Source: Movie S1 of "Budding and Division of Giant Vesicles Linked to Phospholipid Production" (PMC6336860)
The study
The authors make cell-free giant vesicles from a synthetic alkyne lipid (LH), a short-chain alkyl azide (AH) and a little cholesterol. Copper(I) catalyses a reaction joining LH and AH into a two-chain phospholipid containing a triazole ring (TPC). They ask how making this lipid in place affects the vesicles.

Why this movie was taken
It is the main example of the full treatment. Equal volumes of vesicle dispersion, catalytic solution (copper(I) chloride 10 mM, ascorbic acid 20 mM), LH (9 mM) and AH/cholesterol (9/1 mM) were mixed in a sealed chamber on a cover glass at 22–25 °C. Single-panel phase contrast, 40× objective, no fluorescent marker; grey levels are optical contrast only. There are no living cells. The printed clock, apparently hours:minutes:seconds:frames, runs from about 15:00 to 45:29 (min:s); the paper gives its first still, at 15:08, as 15 min after mixing. Playback may skip time, so follow the clock. Scale bar 10 µm.

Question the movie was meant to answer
What, if anything, happens to the size, shape, contrast and number of vesicles over time after catalyst and precursors are added?

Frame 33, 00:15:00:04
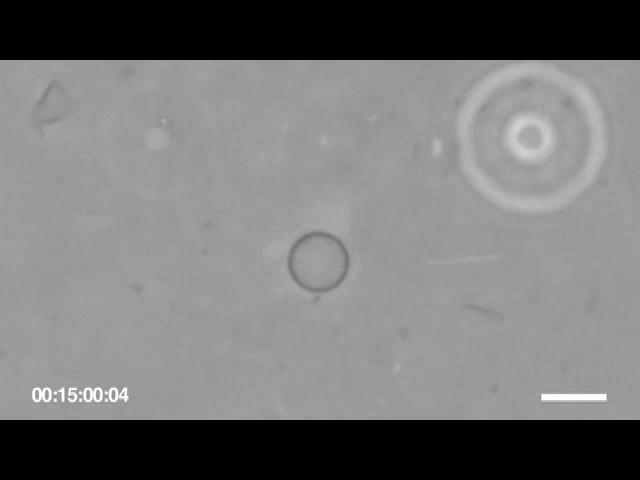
This is a cell-free model of a growing membrane: giant vesicles, closed lipid shells around water, built from the alkyne lipid LH, the azide AH and a little cholesterol. Such shells hold together because hydrophobic chains pack away from water. Copper(I), which ascorbic acid helps keep reduced, joins LH to AH through a triazole ring, giving the two-chain phospholipid TPC. Because fresh precursors were supplied along with catalyst, the vesicles could gain membrane material as well as change composition. The experiment asks how they respond. If area outpaces enclosed volume, a sphere should become floppy, deform or bud; if water enters in step, it could simply enlarge; altered packing could also destabilise it.

About 15 minutes after mixing, the focused vesicle is a closed sphere roughly 9 µm across. Its smooth, circular outline shows no visible excess membrane, and its interior nearly matches the medium in contrast, suggesting a mostly watery lumen. The thin, even rim fits a membrane of few layers, though phase contrast cannot count them. A larger set of concentric rings nearby is probably an out-of-focus object, so it cannot be read as a nested vesicle. Small particles and filaments, possibly lipid aggregates, lie around them. Chemistry may already be under way, so this is not a true pre-reaction baseline, and TPC itself is invisible here.

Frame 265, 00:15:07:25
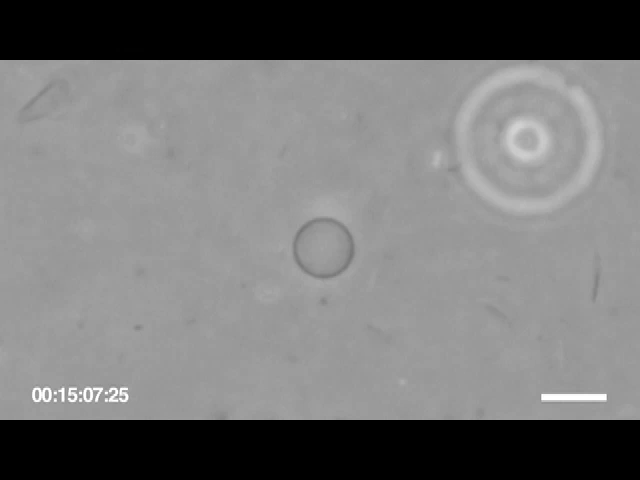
The vesicle holds its size and shape over these eight seconds, so growth or budding is too slow to register, or has not begun. It stays a smooth sphere about 9 µm across, with no sign that membrane area is outrunning enclosed volume. Its rim becomes thinner and paler and its lumen slightly greyer, but a small shift in height relative to focus would do this, so I would not read it as membrane thinning or a change in contents.

The vesicle drifts about 2 µm, independently of the ringed object, as expected for a free particle of this size moved by thermal motion and perhaps weak flow. A small speck that started close to its edge is now 3–4 µm away. The vesicle shows no neck or tether to it, so it is more likely a separate lipid particle than a shed bud. Nearby filaments tilt and fade in and out of focus, suggesting they too are suspended freely. Any TPC being made remains undetectable here.

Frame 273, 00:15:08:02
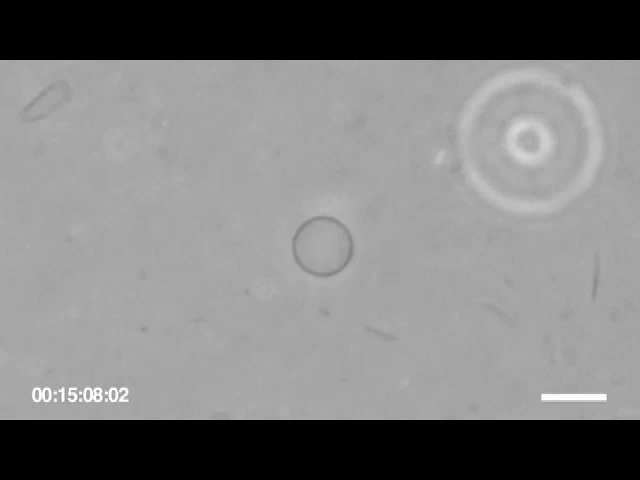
The vesicle makes no detectable response in this fraction of a second: it remains a smooth sphere about 9 µm across, with no bud, flattening or undulation. That is no test of the chemistry, because even ongoing TPC synthesis would add too little membrane to see in so short a time. Since the paper's first still carries this clock time, the sphere makes a useful size and shape reference for later frames.

An object in the far corner, which I had grouped with the filaments, now looks more like an elongated, closed vesicle roughly 9–10 µm long and 3 µm wide. Its faint far edge has come into focus, so this is clearer viewing and not a shape change. Such a body has more membrane for its volume than a sphere, but whether that comes from the reaction or from preparation is unknown. The small particle below the round vesicle moves further off, supporting the view that it is separate.

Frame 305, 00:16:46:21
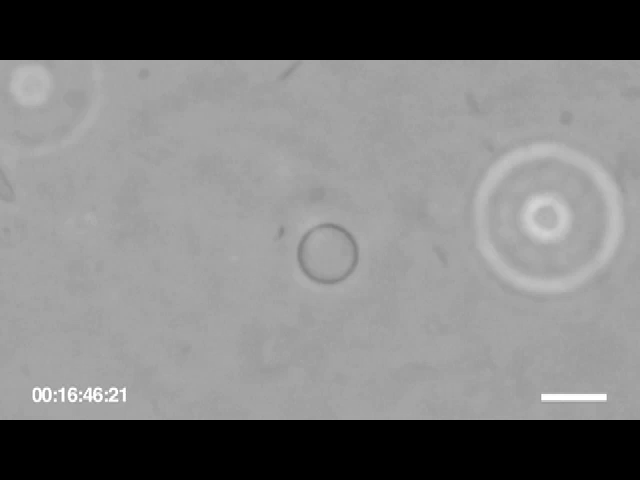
The focused vesicle still shows no measurable growth or deformation nearly 1 min 40 s later. It remains a smooth sphere about 9 µm across with an even rim and a watery-looking lumen, so neither swelling nor visible excess membrane has developed. A diameter change of 1–2% would be missed, so membrane area could have risen by a few percent unseen. TPC synthesis may therefore be slow, or its product may be replacing precursor lipid with little net gain in area. The recording skips most of this interval, so I assume this is the same vesicle from its matching size and place.

Its neighbours have been rearranged by drift or by a shift of the field: the ringed object lies about 11 µm from its former position, and a second one has entered. The slight widening of the first object's outer ring is better explained by height than growth. Most filaments have left the focal plane, which does not show they were consumed.

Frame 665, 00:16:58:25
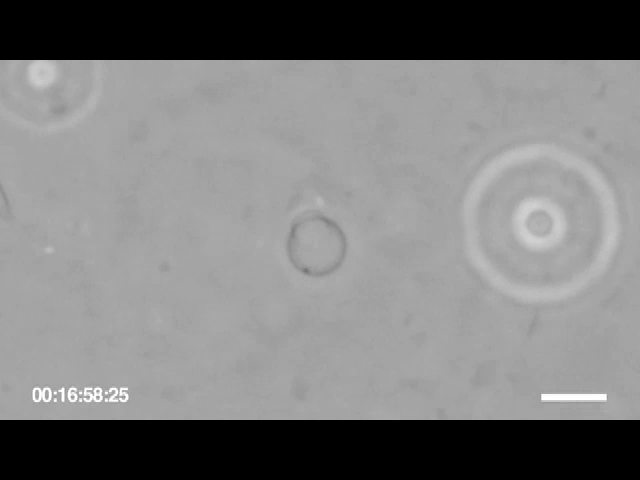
The focused vesicle starts to respond: its round outline bulges on one side. From about 16:49 the rim thickens into two dark shoulders, and by 16:51–16:52 a low dome rises between them, about 1.5 µm high on a base about 6 µm wide, making the vesicle egg-shaped. At 16:54 the bulge is almost hidden as the sphere comes into sharp focus, then it returns by 16:56 and is still there at 16:58. The main body stays within about 2% of its earlier size, so this is local deformation without measurable swelling.

The dome's edge runs into the vesicle's outline at both shoulders, and the old rim fades between them. That is what a bulging membrane would look like: newly made TPC, or precursor lipid entering the shell, could add area faster than water enters, and unequal insertion between the leaflets could bend the spare membrane outward. A small vesicle or lipid aggregate overlapping the sphere could look similar, because a bright speck moves beside the dome and no neck is resolved. The brief disappearance fits a bulge turning out of focus better than one forming twice. A dark particle reaches the opposite rim at about 16:56 and stays against it, but contact is not fusion.

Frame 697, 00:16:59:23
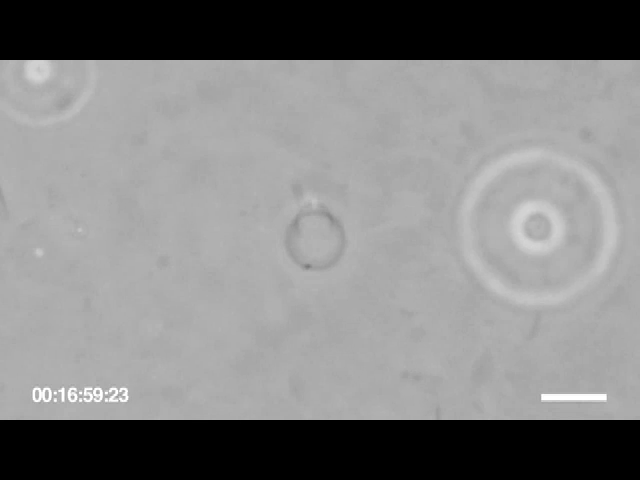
The focused vesicle keeps its main body at about 9 µm, but the irregular side is being rearranged within a second, so there is still no measurable growth. The faint dome loses its earlier outline. A lower, narrower cap is now clearer, with thickened rim on both shoulders and bright and dark specks just outside. This is probably too fast for TPC synthesis to have supplied the change in area. Membrane already present could be shifting, or an attached small vesicle or aggregate could be rolling across the sphere or through focus. The doubled outline near the cap fits an overlapping small vesicle, though an inward fold could look similar and no neck is resolved. The change weakens the idea of a steadily growing bulge without excluding local deformation.

On the opposite rim, the dark particle slides back and forth along the edge while the vesicle drifts, without visibly leaving it. That suggests loose attachment more than chance overlap, but shows no fusion.

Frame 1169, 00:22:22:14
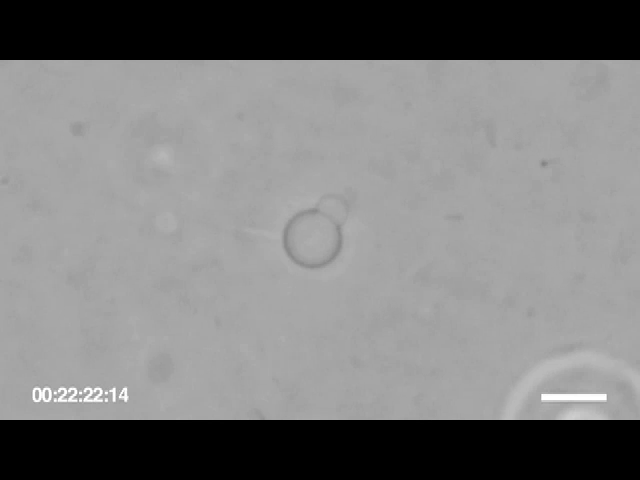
The main sphere now carries a smaller, closed-looking vesicle about 4.5 µm across on the side where the dome appeared, and has itself shrunk slightly, from about 8.8 to 8.6 µm. The clock skips over five minutes, so the steps between were not recorded. The shrinkage favours budding: it removes about 9% of the sphere's volume, and the pair's combined volume stays within about 5% of the original. Docking of a free vesicle would not shrink the larger one. A sphere that merely lost water would also keep its membrane and become floppy, yet this one is still round, so membrane has left it, most simply into the bud. The two surfaces together need roughly 15–20% more area than the first sphere, which TPC synthesis or precursor uptake could supply, though the movie cannot say which.

From 22:07 to 22:22 the small vesicle fades, almost vanishes at 22:20, then reappears in the same place, so it is probably rocking through focus around its contact. The parent's rim is dark at the two shoulders and faint between them, as it was at the dome, but no neck or shared lumen is resolved. A thin filament beside it may be adhering lipid.

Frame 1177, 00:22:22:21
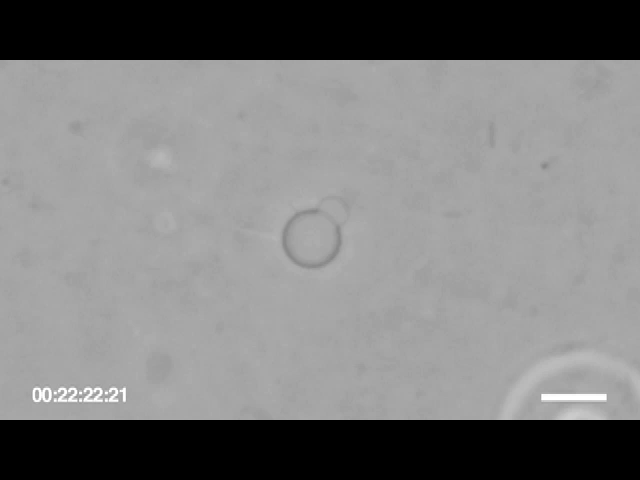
The vesicle pair shows no growth, separation or fusion in this roughly quarter-second interval, which is far too short to test membrane gain from TPC synthesis. The parent stays a smooth sphere about 8.6 µm across, and its partner stays about 4.5 µm across on the same side. The smaller vesicle's rim is a little fainter and sits a fraction of a micrometre differently against the parent, which fits thermal rocking around a contact better than any change in its membrane. Whether a neck joins the two lumens is unresolved, so the case for budding rests on the parent's earlier loss of volume and not on anything seen at the junction.

A pale strand about 6 µm long runs out from near the opposite side of the parent in both frames. It could be a lipid filament or thin membrane tube stuck to the vesicle, or a free filament lying above or below it. The parent shows no pulled-out point where the strand approaches, so nothing here indicates a tether drawing membrane from it.

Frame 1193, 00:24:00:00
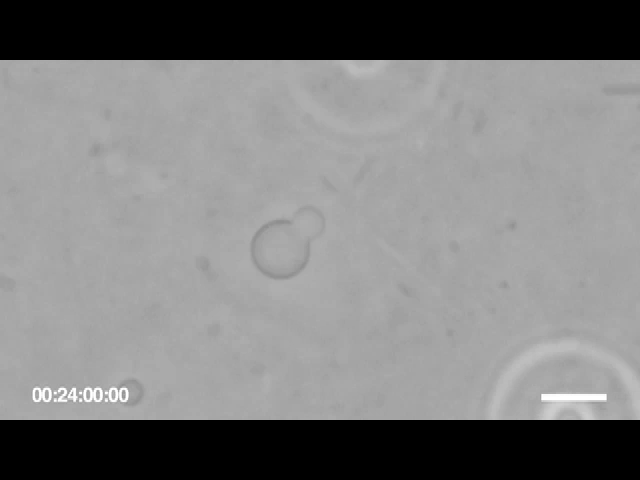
The two vesicles now look like one pear-shaped body, which favours a shared membrane over simple docking. After about a minute and a half, most of it unrecorded, the smaller vesicle is in clearer focus and protrudes further, with its centre about 6 µm from the parent's instead of 5. The parent's rim, earlier traceable across the junction, fades there along a stretch roughly 3–3.5 µm wide. A broad open neck joining the lumens would look like this, but a thin shared wall, or a tilted vesicle whose halo hides the parent's rim, could too.

The pair has drifted about 5 µm, also shifting relative to the ringed object, without separating, so attachment is now well supported. The parent is still about 8.6 µm across and its partner about 4.5 µm, so the greater protrusion comes from the pair rotating into the focal plane, the bud rounding up, or both, and not from measurable growth. Together with the parent's reduced size, the shared outline strengthens budding from membrane added by TPC synthesis or precursor uptake, although partial fusion of two vesicles is not excluded by the junction alone.

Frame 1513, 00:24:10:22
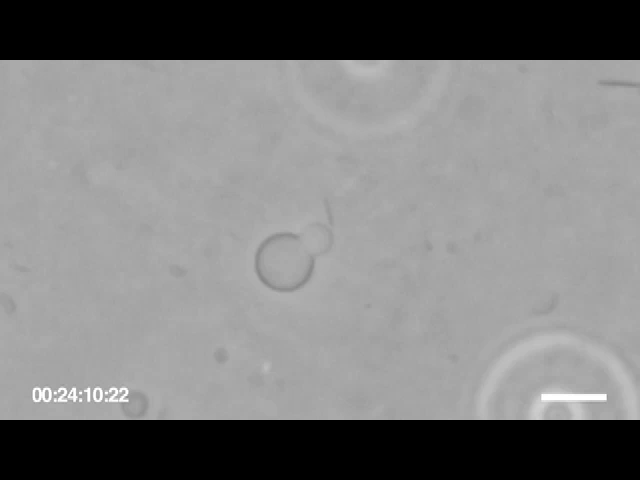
The two vesicles behave as one joined body: over about eleven seconds they drift roughly 2 µm and turn about 8° while their centres stay 6–6.4 µm apart. The parent remains about 8.6 µm across and its partner about 4.4 µm, so there is no measurable growth, pinching off or merging into a single sphere. The interval is probably too short to show membrane gained from TPC synthesis or precursor uptake.

The missing stretch of parent rim between them, still about 3–3.5 µm wide, persists as the parent fades and sharpens again. That makes a chance tilt less likely and modestly favours an open neck, although a thin shared wall would look the same. The partner's rim is now paler than the parent's, most likely because it sits at a slightly different height. Fewer membrane layers is possible, but phase contrast cannot show that.

A filament about 4 µm long swings round until its end seems to meet the partner's rim. It previously lay clear of it, so it is probably a free lipid strand brushing past, not a tether pulled from the membrane.

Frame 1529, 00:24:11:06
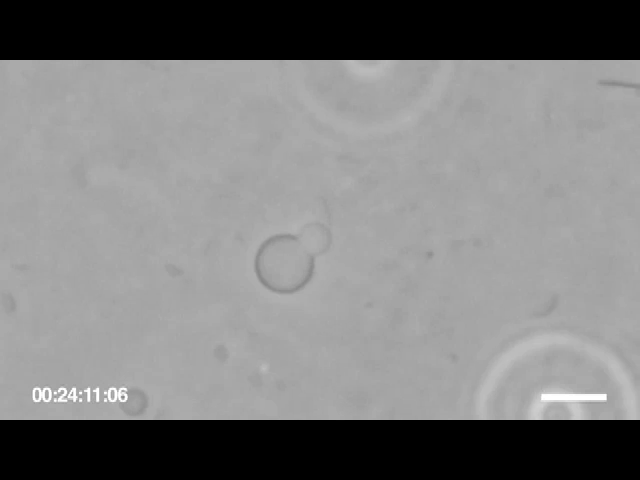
The joined pair makes no detectable growth, pinching or fusion in this roughly half-second interval, which is far too short for TPC synthesis or precursor uptake to add visible membrane. The parent stays about 8.6 µm across and its partner about 4.4 µm, with their centres still a little over 6 µm apart. They shift by only a few tenths of a micrometre and turn a few degrees together, as thermal motion would make a single attached body do.

The parent's rim still fades where the partner meets it. This again fits an open neck but cannot exclude a thin wall between the two lumens, so the junction alone does not settle how the pair arose.

The filament that seemed to touch the partner has almost vanished from focus, while the partner's rim shows no pull or dent. That supports a free lipid strand passing by, although a strand attached at one end and tilting out of focus could look similar.

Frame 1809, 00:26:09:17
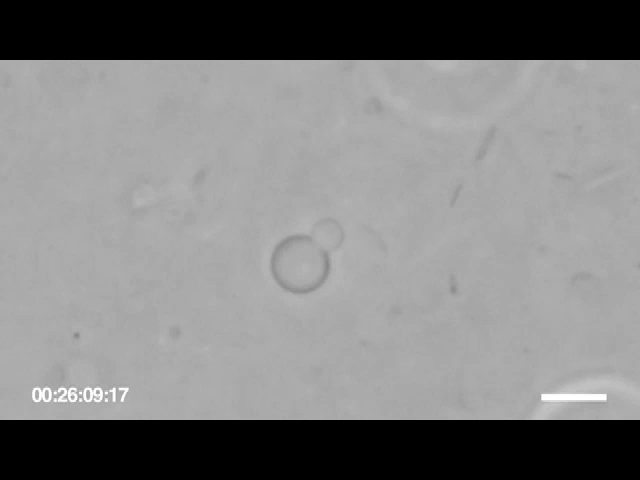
The joined pair holds its form for another two minutes, so whatever produced the smaller vesicle is not visibly continuing. The parent is about 8.5 µm across, its partner about 4.4 µm and their centres about 6.2–6.6 µm apart, with no pinching off or collapse into one sphere. Steady TPC synthesis or precursor uptake might have enlarged the partner or reshaped the junction. A gain of a few percent in total membrane area would still go unnoticed, and most of the interval is unrecorded.

From 26:01 to 26:09 the partner swings roughly 10° around the parent and back, keeping its distance, as thermal rotation of one attached body would produce. Both rims fade together near 26:04 and recover, which is a focus change. The partner's outline is now clearer and nearly circular up to the junction. That slightly weakens my case for a wide open neck: the neck may be narrowing, or a thin dividing wall may lie between the lumens.

More short filaments are in view, but drift through focus could explain that without new lipid assembly.

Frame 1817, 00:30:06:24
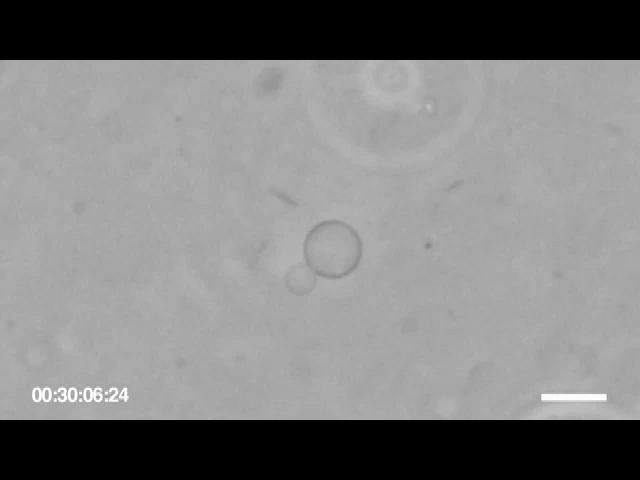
The smaller vesicle now looks more separate from its parent, as if a neck had narrowed, though the two remain together. After nearly four minutes, mostly unrecorded, their centres are about 6.6 µm apart, now at least the sum of their radii. The parent's rim is nearly continuous where the 3 µm gap was, leaving a paler contact of roughly 1.5 µm or less. In a budding vesicle, spare membrane lets the neck constrict until two full spheres touch nearly at a point. Tilt could have shortened the earlier distances, so the narrowing is likely but not proven.

The parent is now about 8.5 µm across and its partner about 4.4 µm. The parent has lost about 12% of its first volume, and the partner holds about the same amount, so enclosed volume has been divided between them with little net gain or loss. Their combined membrane is about 16% larger than that of the original sphere, which fits area growing while little water entered.

The partner now lies on the opposite side of the parent. Rotation of an attached pair would do this, but so could the partner rolling around the parent, which would argue against a fixed neck.

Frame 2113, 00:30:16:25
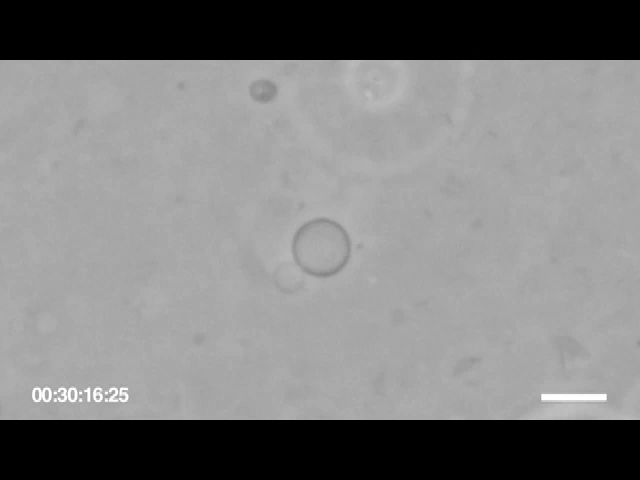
The two vesicles stay attached without measurable growth, separation or fusion, so membrane remodelling, if it continues, is too slow to register in ten seconds. The parent remains about 8.5 µm across and its partner about 4.4 µm, with their centres 6.7–7 µm apart. They drift nearly 2 µm together and end in almost the same orientation. That argues against the partner rolling freely around the parent, though a sticky contact could hold it as well as a fixed neck.

The parent's rim now looks essentially continuous beside the partner, and the centres lie slightly beyond the sum of the radii. A broad open neck is therefore unlikely, leaving a narrow or drawn-out neck, or two closed spheres barely touching. Both blur together twice, and the paler partner nearly vanishes at 30:13–30:15 before returning, so its fading reflects height and not membrane loss.

A dark oval body about 4 µm long sharpens some distance away. Its contrast suggests dense or multilayered lipid, but its blur was already present, so it did not newly form.

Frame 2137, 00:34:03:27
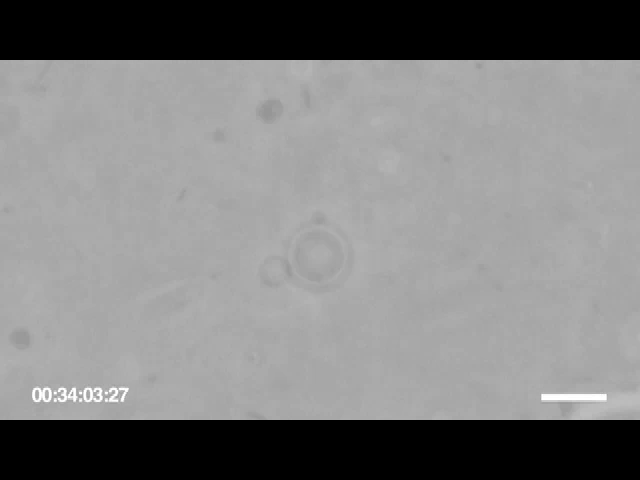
The smaller vesicle is still beside its parent after nearly four minutes, almost all unrecorded, so the association is long-lived, but the frames show no clear new growth. Assuming this is the same pair, the partner is little changed in size, its centre is about 7 µm from the parent's, and the pair's axis has turned roughly 20–25°. That distance is about half a micrometre more than the sum of the radii, so the spheres meet only through a slender neck or contact, or are already a hair apart. The dark patch between them could be such a neck or simply overlapping rims.

The parent has left focus while its partner remains clearer, so they probably lie at different heights. Its rings are therefore best read as defocus, not swelling or a nested vesicle, which supports the same reading of the earlier ringed objects.

A small speck drifts against the parent's rim at 30:17. By 34:03 a dark body about 2 µm across lies close to another part of the vesicle, overlapping its outer defocus ring. It is more likely a lipid particle than a second bud, because it sits beyond the vesicle's true edge and no neck is resolved.

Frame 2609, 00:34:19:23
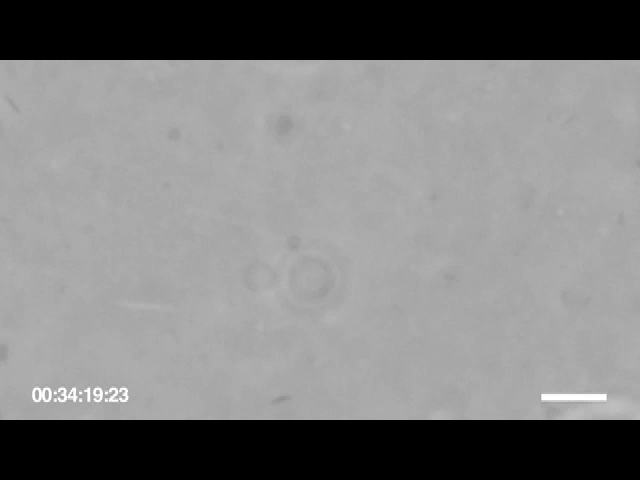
The smaller vesicle now appears to have come free of its parent, or to be held only by a thin, unresolved tether. Their centres, about 5.3 µm apart near 34:12, reach about 8 µm by 34:16 and stay near there at 34:19. Tilting can shorten an apparent distance but not lengthen it, so a rigid pair in contact could not exceed about 6.5–6.9 µm, the sum of the radii. That leaves a gap of at least 1 µm, with some uncertainty because both rims are blurred.

This would be the end of division, with the narrow neck of a bud breaking; weak adhesion between two closed spheres letting go would look the same. Seconds are too short for TPC synthesis to have supplied much membrane, so accumulated strain or thermal motion probably acted on an already slender contact.

The parent comes briefly into sharp focus at 34:06 and 34:11 as a smooth sphere about 8.5 µm across, confirming that its rings were defocus. The partner is invisible both times, so it lies at another height. The small dark body is 2–3 µm clear of the parent's sharp rim at those moments, so it is a separate particle and not a second bud.

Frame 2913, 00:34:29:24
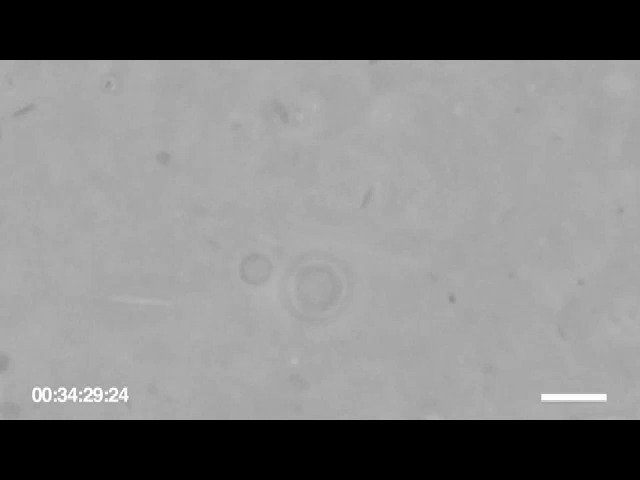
The smaller vesicle has now moved clearly away from its parent, so the break suggested in the last note is well supported. After a brief dip near 34:21, the distance between centres widens from about 8 to 10 µm, leaving a gap of about 3–4 µm. The two also sharpen at different heights, so the true gap is probably larger. Roughly 2 µm in ten seconds is what thermal diffusion would give two free spheres of this size, with no need for a push from TPC synthesis. A thin membrane tether could still go unseen.

Both emerge as closed spheres: the parent is smooth and about 8.4 µm across whenever it sharpens, and its partner a little over 4 µm, with no visible leak, collapse or scar. This fits completed division of a bud; the parent's smaller size than at the start makes two adhering vesicles letting go a less likely account, because docking would have taken no volume from it.

The small dark body stays off the parent's rim and drifts on its own, as a loose lipid particle would.

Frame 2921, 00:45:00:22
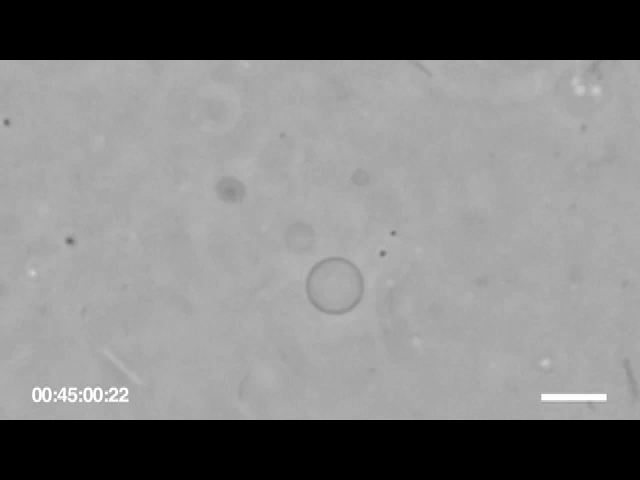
Roughly ten and a half minutes on, almost all unrecorded, the system looks like two separate, stable vesicles: no regrowth, rejoining or new bud is visible. If these are the same pair, the parent is again a smooth sphere, now about 8.4 µm across against 8.8 µm at the start. A fainter vesicle a little over 4 µm wide lies beyond a gap of roughly 3 µm. Together they enclose about 95% of the first sphere's volume within about 10% more membrane, so the outcome fits one sphere divided into two. The slight shortfall may mean a little water was lost late, or may reflect the small vesicle being out of focus.

Identity is less certain here. Two untethered spheres of this size would typically diffuse apart by more than 10 µm in this time, so finding them this close could mean chance, an unseen tether or a different neighbour.

Denser round bodies about 3–4 µm wide and small dark particles now lie nearby, probably compact or multilayered lipid. They could have drifted in, so they do not show continuing TPC synthesis or further division.

